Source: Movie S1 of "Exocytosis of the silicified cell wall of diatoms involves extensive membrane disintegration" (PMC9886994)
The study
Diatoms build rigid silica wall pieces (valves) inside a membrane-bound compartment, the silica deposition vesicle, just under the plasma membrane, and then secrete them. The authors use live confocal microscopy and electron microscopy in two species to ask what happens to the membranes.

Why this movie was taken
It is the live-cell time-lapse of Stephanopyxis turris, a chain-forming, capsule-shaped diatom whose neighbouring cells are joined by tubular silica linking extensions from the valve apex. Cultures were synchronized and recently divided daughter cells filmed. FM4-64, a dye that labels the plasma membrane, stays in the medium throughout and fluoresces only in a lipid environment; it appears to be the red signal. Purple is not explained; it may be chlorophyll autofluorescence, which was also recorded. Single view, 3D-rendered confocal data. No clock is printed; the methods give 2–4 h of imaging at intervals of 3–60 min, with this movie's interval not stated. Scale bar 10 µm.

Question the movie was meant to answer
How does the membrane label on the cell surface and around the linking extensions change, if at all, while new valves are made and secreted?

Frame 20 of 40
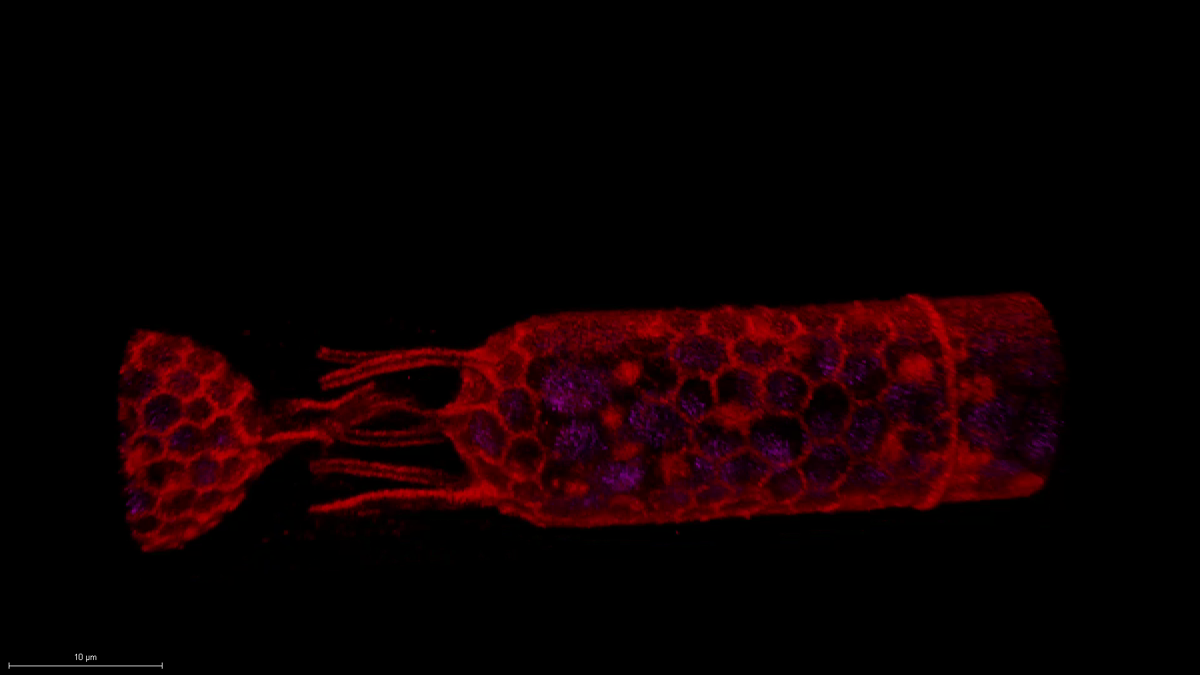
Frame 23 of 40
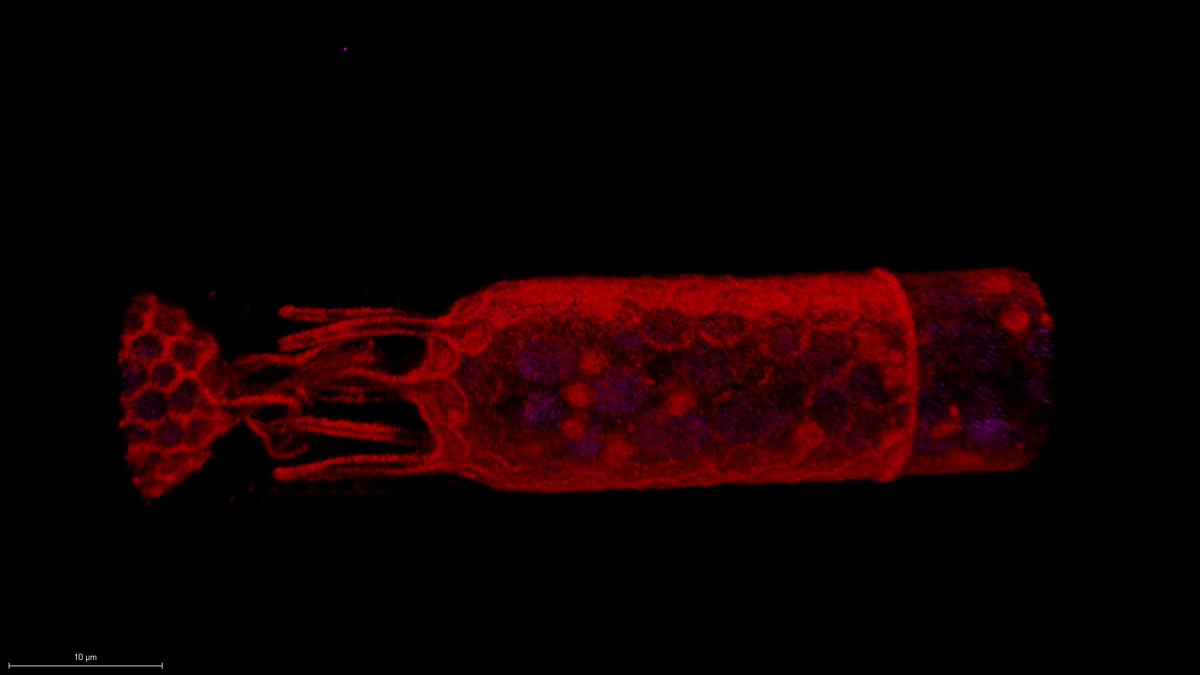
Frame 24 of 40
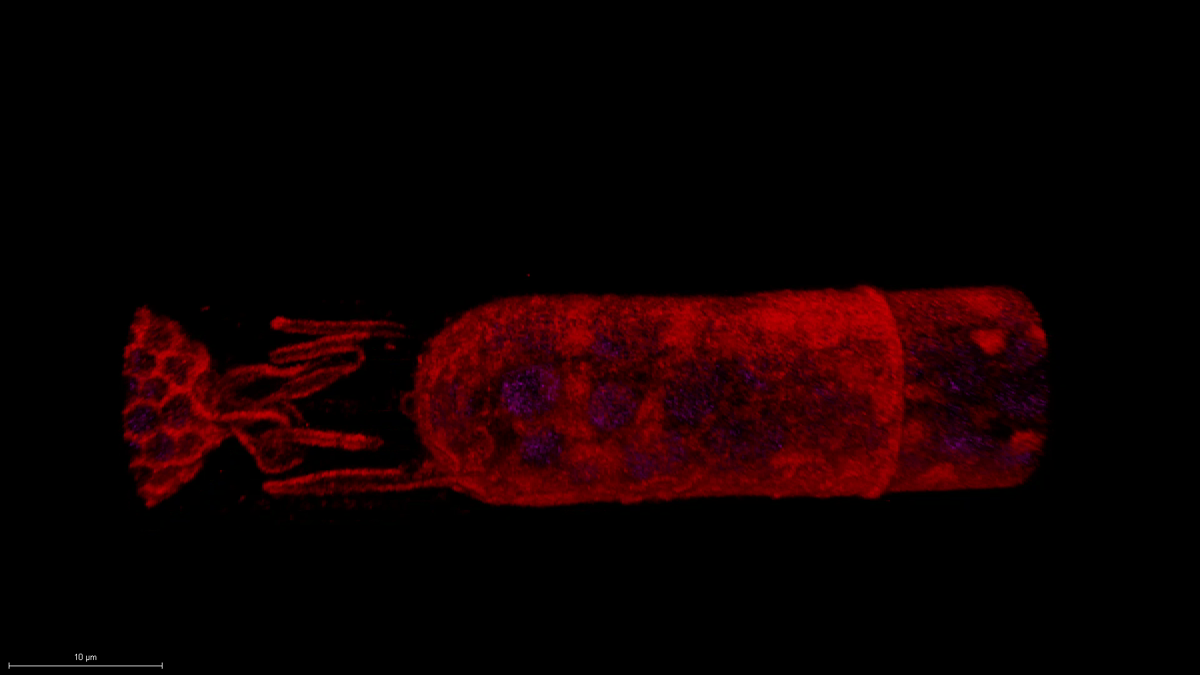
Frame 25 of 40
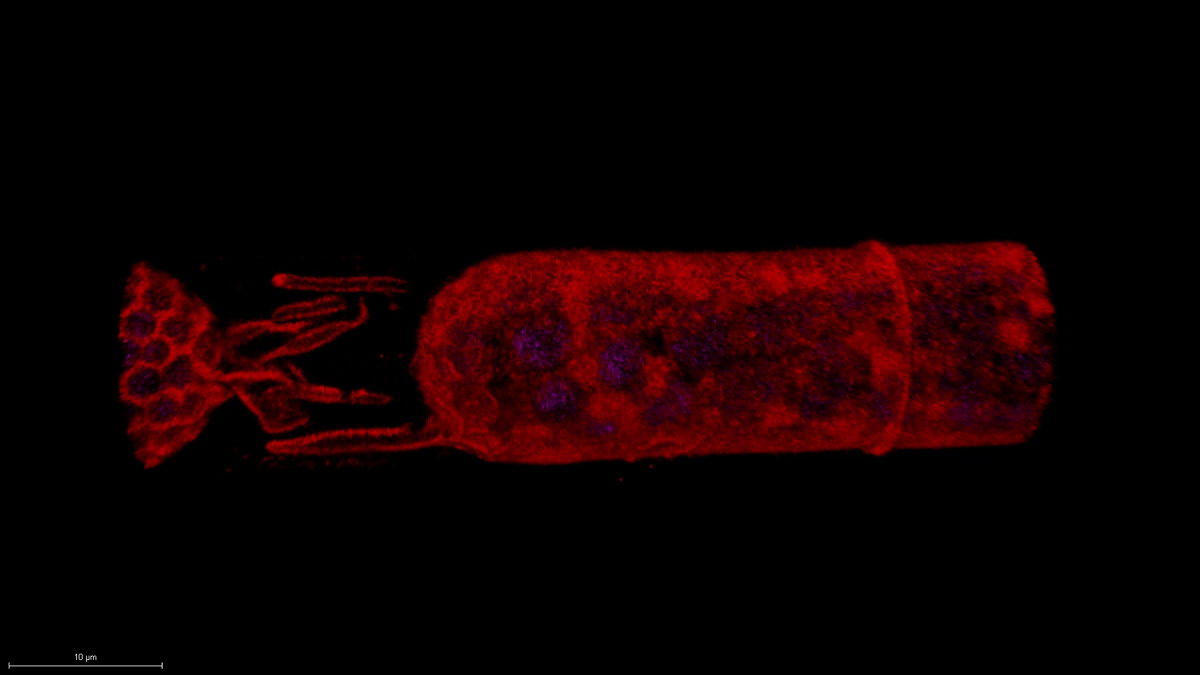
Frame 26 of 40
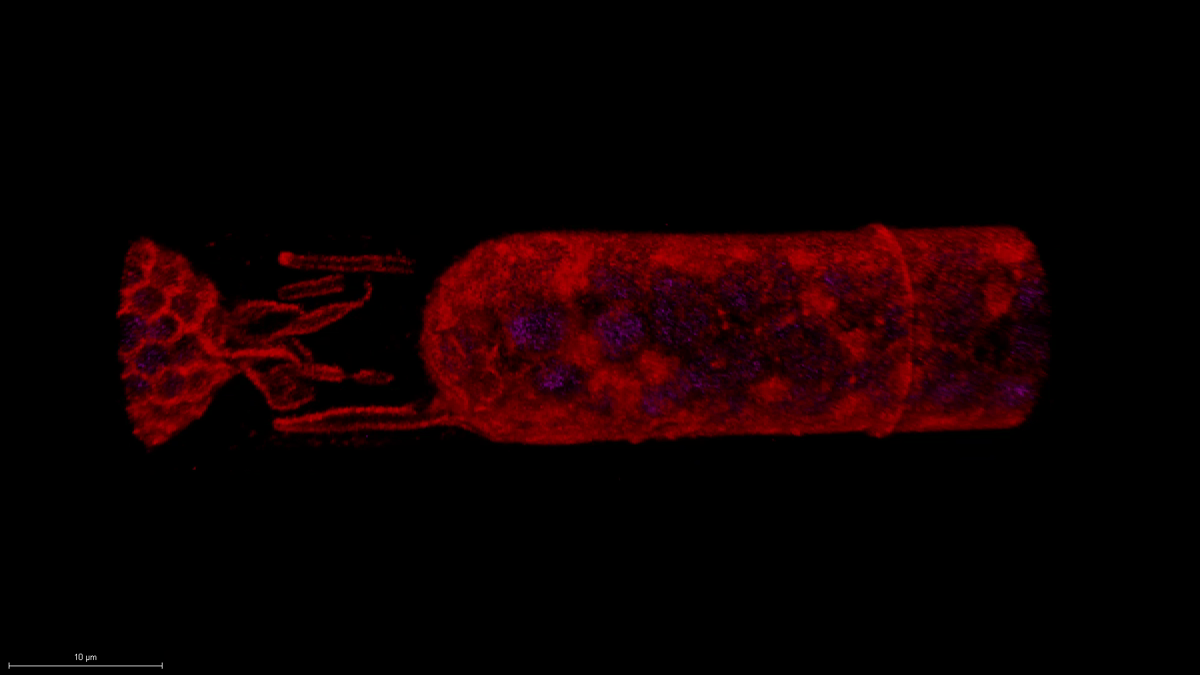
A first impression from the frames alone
Brief, valve-restricted FM4-64 brightening may mark the moment the SDV lumen opens to the medium. Seen: at frame 23 the honeycomb is mostly lost and diffuse label rises over the valve but stops at the ring. By frame 24 the strongest label lies toward the ring, and by frames 25-26 it is less intense. Established: FM4-64 inserts only into membranes it can reach. Inference: if the outer membranes tear, dye could enter the valve compartment and stain the inner SDV membrane, which becomes the new plasma membrane. The old outer membranes would still be present, so labelled layers would briefly add up. The apparent shift toward the ring could mean opening or clearance runs from apex to margin. This would give a live time stamp for exocytosis that is separate from loss of the pattern.

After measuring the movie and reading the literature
New diatom shell flashes when it is released
In one of the two daughter cells filmed, membrane dye over the new silica shell half brightened within one 6-minute frame as the shell was released and then partly faded; the authors already report and plot this in 6 of 7 recordings and suggest that dye reaches a previously hidden membrane, which has not been tested directly.

A diatom makes each new valve inside a membrane compartment beneath its plasma membrane. While the valve grows, external FM4-64 outlines its honeycomb. The first reader saw label brighten briefly over the valve as the honeycomb vanished, and proposed that the compartment had opened and let dye in.

The decisive tests, a fluid dye entering the compartment or raw stacks at short intervals, cannot be run on these files. Two tests that could be run went against parts of the claim. Honeycomb loss and brightening fall in the same 6-minute interval, so this is not a separate clock. The sister shows no step at its own release, although only its tip is in view. The spatial result therefore rests on 1 of 2 daughters.

In that cell the brightening is real. Total red rises 20% between frames 22 and 23. Valve median goes from 56 to 78 while the girdle stays at 43-44; contrast across the ring goes from about 1.3 to 1.96. The sister does not change at that frame, so a gain change is excluded. The authors' raw trace L14 has the same step, 19%, at the same timepoint, so the movie is almost certainly L14 and rendering did not create the rise.

Other details are weaker. At frame 23 apex and rim brighten alike. At frame 24 there is extra label near the rim, mostly along the top side, gone by frame 25, with cytoplasmic patches nearby. In the TEM onset example the enclosure is broken at the rim while the apex is closely covered; T. pseudonana shows breaks at centre and rim. Opening from apex to rim is not supported. The girdle rises one to two frames later. The valve stays about 20% above its earlier level, and several cells in Fig. S5 stay raised, so 'brief' is only partly right.

The explanation is the authors' own: at t=132 signal is enhanced as polygons blur, likely because fusion lets dye stain the compartment membrane. Fig. S5 reports it in 6 of 7 recordings, Fig. 2b shows it, and a reviewer discussed it. Pulse-wash images argue against earlier dye uptake. Which membrane gained dye is inferred; unfolding may contribute. In T. pseudonana, Silicanin-1-GFP had already marked valve exocytosis live.

The finding is confirmed but already reported. Left as new are confinement to the valve, rim excess and later girdle rise, each in one cell.

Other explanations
(1) Membranes detach and unfold, giving more projected or better-resolved membrane without new staining: about 22% as main cause, probably a contributor. For: simultaneous pattern loss and two membranes resolved after release (Fig. S6). Against: raw sums over all slices rise 19%, which redistribution alone should not do. Untested: resolved single slices of this cell. (2) Optical change (chloroplasts, silica, attenuation, rotation): about 11%. For: the cell slides in the field, the top side is brightest, blue over the valve drops 8.5 to 5.4 while girdle stays 7.8, fitting a rendered shell hiding the interior; the untouched control has faint chloroplast bleed-through in the dye channel. Against: the sharp edge at the ring. (3) Display rescale, gain or splice: under 2%. Against: girdle and sister do not step at frame 23 and raw L14 does. (4) Frame-24 rim excess from red cytoplasmic patches or membrane gathered at the rim: as likely as directional clearance; 1 frame of 1 cell, patches visible; it survives in the 30th percentile but is mainly in the top band.

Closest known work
Nearest is the source, PMC9886994 (opened): same event, dye and explanation; only the spatial breakdown is left as new. PMC5525289 (passages opened): in T. pseudonana, Silicanin-1-GFP drops at the valve and rises over the plasma membrane within about 10 min of valve exocytosis, with a PDMPO drop; the same moment marked live, by an SDV protein and a pH-sensitive silica dye rather than dye entry. PMC11385223 (passages opened): SDV membrane dilates before exocytosis in cryo-ET; bears on the detachment rival. PMC8708559 (passages opened): sperm acrosome sheds its outer membranes as vesicles; analogous topology, no FM signal in the passages read. Kuhn and Brownlee on Coscinodiscus with FM1-43 is cited by paper and reviewer; not found by search, not opened.

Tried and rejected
Saturation and gain. Display rescaling: rejected by agreement with raw trace L14. Apex-first opening from ridge loss: ridges are lost along the whole valve in one interval. Sister as replicate: no step, only its dome visible. The first outline segmentation merged extensions and sister, so its tilt values were not used; a straightened-edge version replaced it. From frame 28 the ring is gone and its position was fixed at the last value, so later valve/girdle splits are approximate. L14 was read by hand from the figure, so r and the 1.19 step are approximate.

